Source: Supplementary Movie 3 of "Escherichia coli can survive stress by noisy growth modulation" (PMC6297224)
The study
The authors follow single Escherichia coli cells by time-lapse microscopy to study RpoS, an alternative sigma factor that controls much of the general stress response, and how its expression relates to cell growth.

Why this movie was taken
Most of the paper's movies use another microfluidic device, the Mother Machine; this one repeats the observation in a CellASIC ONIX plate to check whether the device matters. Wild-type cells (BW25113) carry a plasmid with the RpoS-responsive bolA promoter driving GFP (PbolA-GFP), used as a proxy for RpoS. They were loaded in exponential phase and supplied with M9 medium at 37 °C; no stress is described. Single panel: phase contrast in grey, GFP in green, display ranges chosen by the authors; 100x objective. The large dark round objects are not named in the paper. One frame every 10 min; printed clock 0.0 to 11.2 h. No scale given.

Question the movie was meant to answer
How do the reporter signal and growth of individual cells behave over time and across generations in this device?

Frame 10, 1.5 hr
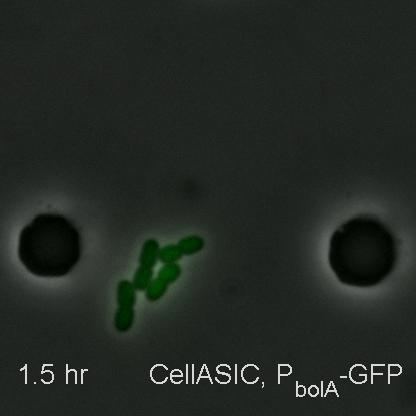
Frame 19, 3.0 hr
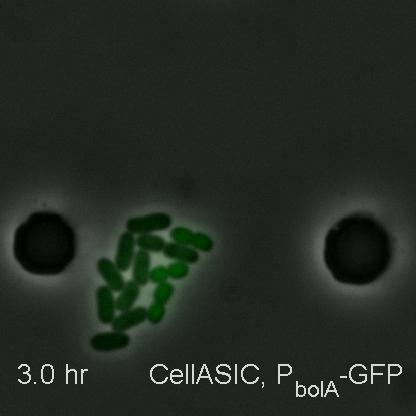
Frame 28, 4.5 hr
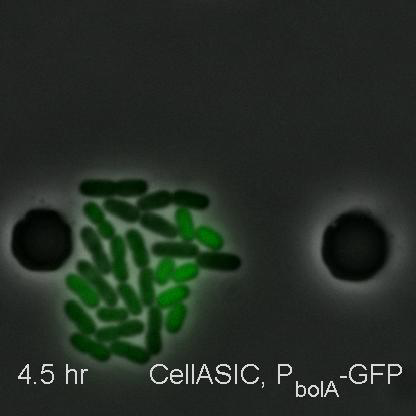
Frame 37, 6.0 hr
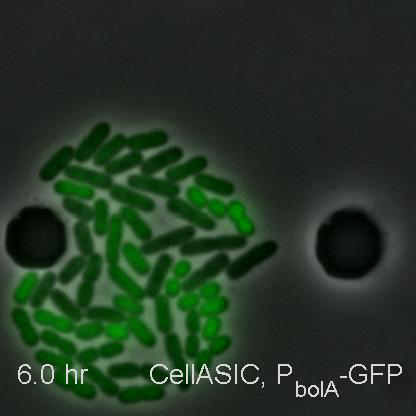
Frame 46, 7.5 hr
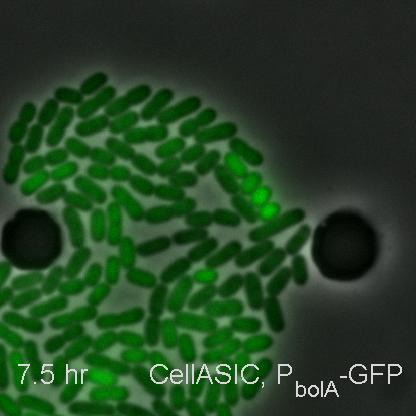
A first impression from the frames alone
One division at about 1.5 h appears to found both a very slow bright lineage and the dimmest, fastest lineage. Seen: at 1.5 h these sisters have similar GFP. The outer one keeps its level, constricts only near 3.0 h, and gives two, then four short bright cells that stay together past 8 h. The inner one dims, divides earlier, and by position its descendants appear to include the very dark tip cells that keep dividing in about 50 minutes. The notes recorded the sister split but not that both branches seem to end at opposite extremes for several generations. Inference: a small difference at or soon after one septation, in RpoS, RssB, plasmid copies or pole age, may have been amplified into opposite long-lived states. One pedigree could be chance, and the lineage is traced by eye.

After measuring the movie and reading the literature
Two bacterial sisters found opposite long-lived growth lineages
In one unstressed E. coli colony, one of four tracked sister pairs split into a fast, dim family and a slow, bright family that kept those traits for hours, but the slow bright state was shared with both daughters of their aunt cell, so that division did not create it.

What is not shown comes first. The cause of this split is untested: there is no movie without RpoS, no second colour and only one fully tracked colony. One of its four sister pairs at frame 11 shows the effect.

Within that limit the observation is right. In frames 9-10 the outer daughter of founder R divides into an outer sister (O) and an inner sister (I). Later divisions could be followed by eye, and clone propagation agreed. The dark tip descends from I and the bright quartet from O. Over frames 11-40, I founded the fastest of eight clones (0.66/h) and O tied for slowest (0.22/h). At frame 36, I was dimmest and O brightest, 34 against 94 display units. Their daughters kept the growth difference (0.67, 0.68 against 0.22, 0.21/h).

The interpretation needs narrowing. The division did not create the bright state: both daughters of the aunt cell are as slow or nearly so, and one was the brightest clone until frame 35. Three of four R-derived cells stayed slow and bright, so I is better described as leaving a shared state. The difference at birth does not predict the outcome: I was brighter in raw signal (49 against 37) and about equal after halo correction (26 against 23).

Several measurements weaken a tidy two-state picture. I was not the fastest clone early on. It re-brightens late. In frames 28-36 the slow bright R2b clone makes less GFP per area than I (17.3 against 20.7 raw). Two of six usable later sister pairs diverge moderately.

A similar split is clear in one of two other movies opened. In Movie 2, a pair picked by eye starts at 69 and 70 and ends at 124-145 against 43-61. Its dim branch lies on the edge, so halo contributes there. Movie 1 shows sharp bright/dim boundaries in two channels, without tracked sisters.

The simplest account, about 70% likely, is the paper's own: RpoS and growth inhibit each other, states last generations, and noise decides which cell leaves. Pole age is a weak rival, supported by O's older pole and contradicted by the aunt's daughters and one Mother Machine channel. Plasmid partitioning cannot be tested here.

Supplementary Fig. 5b arrows this same bright lineage from 0 to 11 h, so half the finding is published. The opposite fate of its sister did not appear in the searches made. Sisters that start alike and diverge are already described in E. coli. This is a new case of a known kind, not a mechanism.

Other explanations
Old-pole (ageing) bias as the main cause, about 12%. For: by geometry O carries R's outer, older pole; the bright sister in Movie 2 may too (inferred); in Movie 1 x845 the closed-end cells stay bright; old daughters are known to grow slower. Against: R2a and R2b, an old/new pair, are both slow and bright; in Movie 1 x908, frames 93-99, the closed-end cells dim while a pair pushed down from them stays bright. Poles of L2a/L2b and L4a/L4b were not assigned.
Unequal plasmid copies or another partitioning difference, about 10%. For: plasmid reporter. Against: copy number alone does not predict a threefold growth difference; the paper reports consistent results with a chromosomal reporter. Not testable here.
Edge position, halo or nutrient, about 5%. For: halo raises interior cells; in Movie 2 the dim branch is on the edge. Against: O is on the edge too, I began inside, the split survives halo correction and growth comes from phase contrast.
Tracking error, about 3%: divisions were visible.
Separately, chance selection of the most extreme pair is not excluded: the pair was chosen because it looked extreme, and it is 1 of 4.

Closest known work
Nearest: PMC6297224 (source, opened): same movie, same bright slow lineage arrowed, multi-generation RpoS pulses with slow growth. What is left as new: only that this lineage's sister founded the clone that became fastest and dimmest, with the numbers.
PMC7932692 (opened, passages): E. coli 'sisters machine'; sisters' fluorescence starts identical and diverges within two cycles. Differs: not RpoS; growth rates of sisters re-converge and persist together there, unlike I/O.
PMC5559607 (opened, passages): sisters become individual within the first tenth of the cycle; RpoS and RpoH reporters tested against heat survival. Differs: outcome is survival, not multi-generation growth states.
PMC11578582 (opened, passages): old daughters elongate slower and have fewer ribosomes; bears on the pole rival only.
PMC10431680 (search listing only, not opened): sigma-B pulsing in B. subtilis.

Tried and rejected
'A small sister difference at birth predicts fate': for this one pair the raw order at birth is opposite to the final one and halo-corrected values are about equal. 'Growth changes first': withdrawn, because halo-corrected GFP separates in the same frames. First segmentations failed (cells removed or gaps filled); redone in a check. Automatic tracking of Movie 2 lost one seed and leaked between packed cells; replaced by hand-placed spots on one pair chosen because it diverged, so it gives no rate. In Movie 2 the clone brightest at frame 15 (C1) looks dimmer later (its automatic label is contaminated), so bright states there need not last. Halo correction over-subtracts crowded cells (negative production for I), so raw values are given.

